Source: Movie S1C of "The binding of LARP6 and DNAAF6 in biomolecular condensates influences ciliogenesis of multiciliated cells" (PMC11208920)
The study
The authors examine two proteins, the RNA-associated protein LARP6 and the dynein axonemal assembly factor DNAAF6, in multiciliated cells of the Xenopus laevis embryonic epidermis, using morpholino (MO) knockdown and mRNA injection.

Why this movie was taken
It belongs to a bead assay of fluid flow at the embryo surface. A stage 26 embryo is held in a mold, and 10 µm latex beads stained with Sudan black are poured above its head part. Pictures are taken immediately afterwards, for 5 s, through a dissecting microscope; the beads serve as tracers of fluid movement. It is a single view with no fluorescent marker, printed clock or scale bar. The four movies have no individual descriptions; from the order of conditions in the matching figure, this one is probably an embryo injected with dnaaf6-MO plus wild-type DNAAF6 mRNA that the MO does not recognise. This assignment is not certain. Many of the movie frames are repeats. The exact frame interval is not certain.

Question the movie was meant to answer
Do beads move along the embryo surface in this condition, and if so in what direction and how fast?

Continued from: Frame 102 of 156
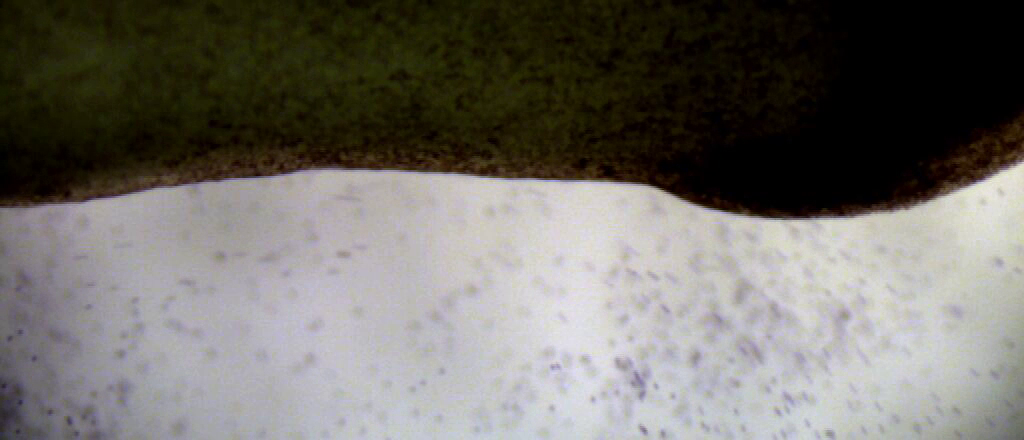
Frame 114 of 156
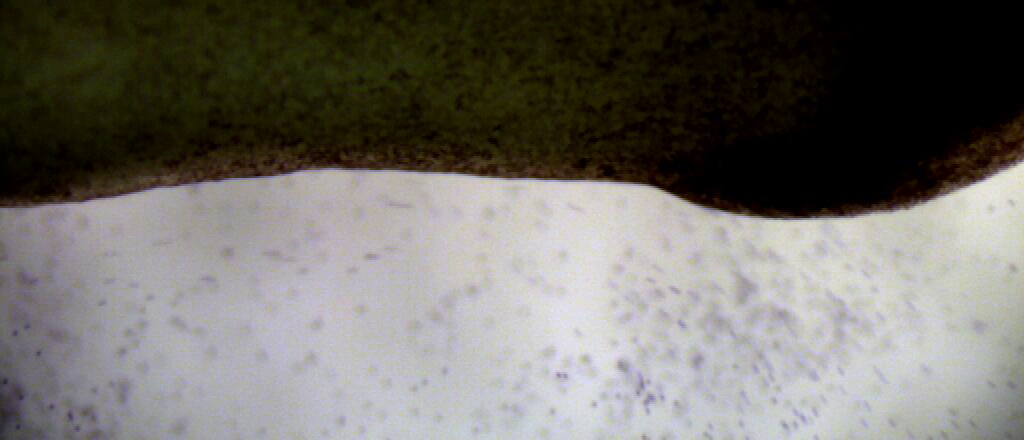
The skin's pump keeps driving fluid steadily, and the fast bead now shows this over a longer stretch of epidermis. It slid roughly 110 µm more in two steps, nearly parallel to the skin. If it is the same bead followed since frame 78, it has travelled about 340 µm on the 10 µm assumption, probably past several multiciliated cells, without a stall. That suggests no large gap in pumping along this flank, although viscosity would smooth over a few weak cells.

The stream begins leaving the body earlier than I implied. A thin streak, probably a bead that was blurred in the previous frame, moved obliquely outward while still beside nearly flat skin before the bulge. Its obstruction, or back-pressure from fluid confined by the mold, is probably felt upstream, so weaker ciliary beating on the bulge is not needed to explain the turn.

Farther out, a dark bead shifted about one width almost straight away from the skin, while small upstream beads edged toward it, consistent with outflow and inflow arms. Working dynein arms and DNAAF6 rescue remain inferred.

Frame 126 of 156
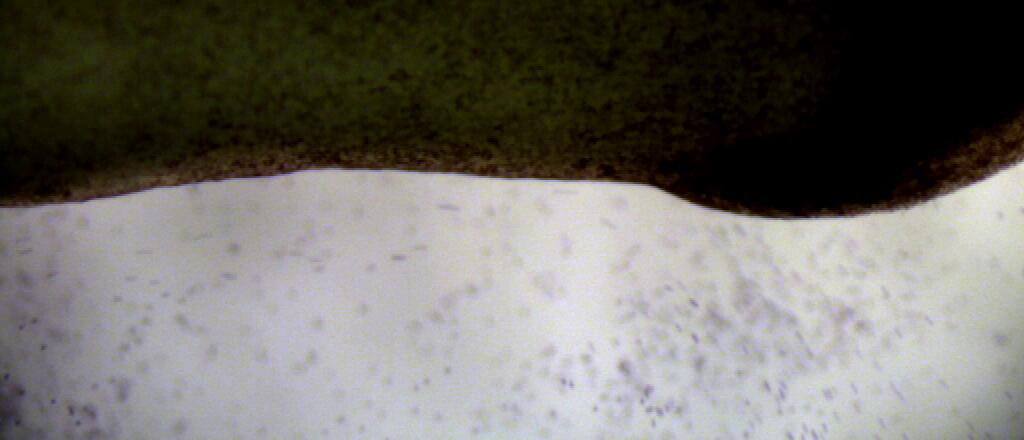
The skin's pump keeps its direction, though the fast bead is now slightly slower. It slid about 95 µm in two similar steps, some 15–20% less than when it was first followed, having drifted to about 70 µm from the epidermis. Streaks farther out covered about four widths and then two to three, so speed still falls with distance from the ciliated surface and the small loss needs no weakening of the cilia.

Fluid closest to the flank follows the skin farther than I suggested last time. A faint, long streak just off the flat epidermis before the bulge slid nearly parallel to it, by about 100 µm in two steps, as fast as the fast bead. The outward turn there therefore involves fluid somewhat farther out, while multiciliated cells with polarised beating probably keep driving the innermost layer.

Below the bulge, a blurred clump spread into a paler smear as sharp beads nearby moved obliquely outward. That is consistent with overlapping tracers being sheared apart, not mucus. Working dynein arms and DNAAF6 rescue remain inferred.

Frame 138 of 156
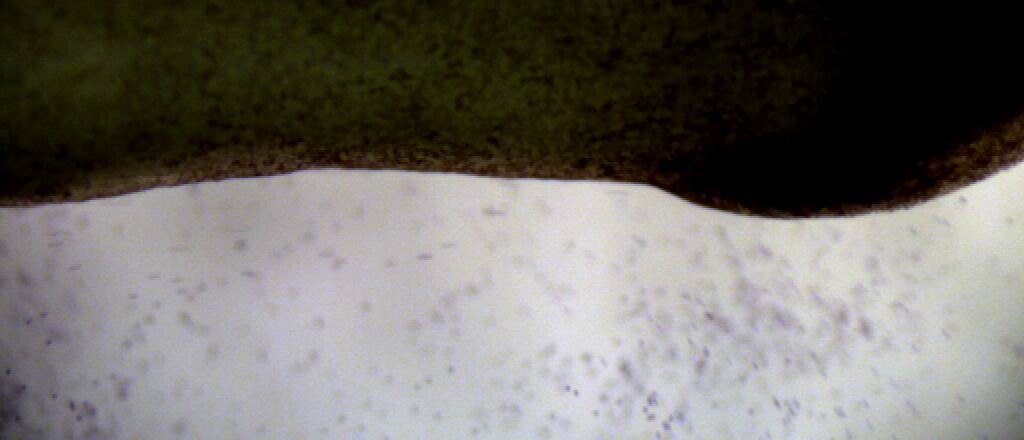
The skin's pump holds its direction, and its reach along the flat epidermis before the bulge can now be compared at two distances. The faint streak there slid nearly parallel to the skin by roughly 100 µm in two steps, as fast as in the last interval. It stayed about 20–25 µm from the edge, a little beyond the reach of these cilia, which are about 15 µm long [PMC12019409], although its depth is uncertain. It was therefore probably dragged along by the fluid and not struck by cilia.

The original fast bead, about 70 µm out, covered about 90 µm, passing a blurred, slow one. Speed therefore changes little across this inner layer, then drops farther out: a sharp bead some 170 µm from the skin covered only about 55 µm. Viscosity probably spreads the drive from scattered multiciliated cells into one broad fast layer.

Before the bulge, a sharp bead farther from the skin still moved obliquely outward, by about three to four widths, so the turn spares the innermost fluid at least up to the bulge's base. Working dynein arms and DNAAF6 rescue remain inferred.

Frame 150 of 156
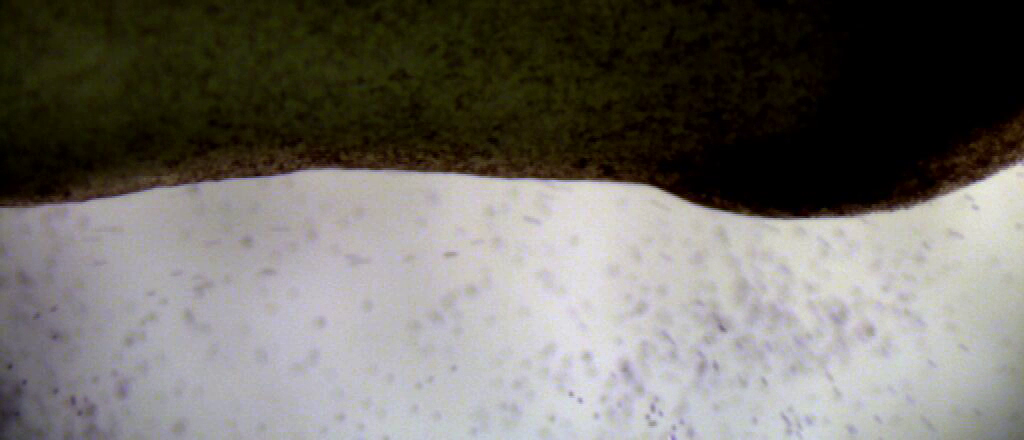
The skin's pump still drives fluid the same way as the movie nears its end, and the inner stream can now be followed to the bulge's base. The streak nearest the flat epidermis advanced about 95 µm, bending outward where the skin bends and staying about 25–30 µm from it, as expected if cilia drive it along the surface. The original fast bead, farther out, covered about 85 µm, roughly a quarter less than when it was first followed. It has meanwhile drifted to about 80 µm from the skin, so it is leaving the fastest layer, and the loss need not mean weaker beating.

At the start of the bulge's crest, a faint streak close to the skin lies almost parallel to it, but another just beyond moved obliquely outward by about two widths in the last step, less than the roughly three on the flank. Whether the innermost fluid stays attached over the crest is therefore unclear. Weaker ciliary drive there, spreading flow or a different depth could each explain the lower speed.

The sustained, directed flow is best explained by polarised multiciliated cells with working dynein arms. DNAAF6 rescue, its completeness and head-to-tail direction remain unproven here.

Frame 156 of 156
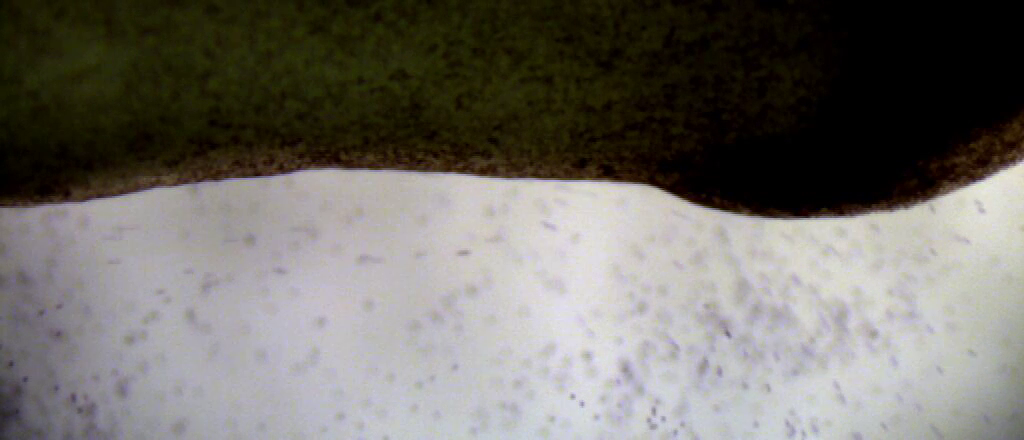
The skin's pump ends the movie with its direction unchanged, and its inner stream rounds the start of the bulge. A faint streak at the bulge's base moved about three bead widths, close to parallel with the sloping epidermis. At the crest, however, the faint streak that lay along the skin in the last frame probably moved about two widths obliquely outward, so even the innermost fluid seems to leave the surface there. Farther out, a sharp bead before the bulge turned outward, a dark streak on the flank slid about two widths, and distant upstream beads shifted half a width or less.

Overall, beads moved steadily along the body toward the bulge, at roughly 150–300 µm/s in the tracked near-skin stream if the timing and size assumptions hold. Two companion embryos poured with beads in the same way show only about 20 µm/s in the same direction, so settling and pouring currents are a poor explanation here. Polarised multiciliated cells with working dynein arms best explain the flow. It fits DNAAF6 rescue, although the treatments are not confirmed and the head-to-tail direction is still unsettled.

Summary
The embryo's skin probably works as a pump: multiciliated cells beat with a shared polarity, powered by axonemal dynein arms that need factors such as DNAAF6 for assembly, and viscosity carries their drive into the fluid. Cilia are not resolved here; the beads report only the flow.

Streaked beads at frame 1 already suggested motion. By frame 6 (about 0.2 s, if 156 frames span 5 s), beads were travelling along the body toward the dark bulge. Direction then held to frame 156 (about 5 s), while the embryo stayed still; only about 26 distinct images exist, so brief changes would be missed. Along the flank, speed was highest near the epidermis and fell farther out. An upstream bead pair kept one pace from frame 1 to 66. From frames 78 to 150 (about 2.5–4.8 s), one near-skin bead slid without stalling but slowed by about a quarter as it drifted from about 40 to 80 µm off the skin. Before the bulge, outer beads turned away from the body, whereas innermost fluid followed the skin to the bulge's base (frames 114–156) and probably left it at the crest. Past the bulge, a broad band of fluid streamed obliquely away.

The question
Yes, beads clearly move along the surface, nearly parallel to the flank and toward the bulge, then obliquely outward. Frames 1–30 show direction and gradient; 78–150 give the best speed track; 114–156 show flow beside the skin. Taking the sharpest bead images as 10 µm and the movie as 5 s, speed is roughly 250–300 µm/s within about 70 µm of the skin, about 140–160 µm/s at 120–170 µm, and little farther out upstream.

The companion movies give a comparison. Movie S1A, probably the control, flows in the same direction and somewhat faster (the fastest tenth of bead steps is about 1.4 times longer). S1B and S1D show only about 20 µm/s, also in that direction. Beads were poured in all four, so residual current is unlikely to explain the flow here. If S1B is the knockdown, this embryo's flow is largely, perhaps not fully, restored, as DNAAF6 rescue predicts; assignments are inferred and there is one embryo per condition. Normal epidermal flow runs head to tail [PMC9988884], so the shared direction would make the bulge end posterior, but its anatomy is not identified.

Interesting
1. The outer stream leaves the body before the bulge, while upstream beads edge toward the skin; beyond the bulge the outflow still runs at about 120 µm/s some 250 µm from the skin. The embryo may set up a circulation that renews fluid at its surface, or the mold may force it. Confidence in the paths is good, in the cause low. Test: vary chamber size and image flow in three dimensions.

2. Beads close behind the bulge's crest move at about half the flank's pace, although one at the crest (frames 48–54) kept full pace. Multiciliated cells may be sparser or less aligned there, but shelter, spreading flow or depth could explain it, and S1A also slows toward its rounded end. Confidence is low. Test: stain cilia with acetylated tubulin, map basal-body orientation, and track beads at known depths.

3. Speed changes little between about 25 and 70 µm from the skin, beyond the cilia's known length of about 15 µm [PMC12019409], then falls to about half by 170 µm. Viscous coupling may blend scattered cells into one stream, masking weak cells and making bead speed an insensitive readout of partial rescue. Confidence is moderate for the profile, low for the implication. Test: make mosaic knockdowns and compare high-speed ciliary beating with bead speed.

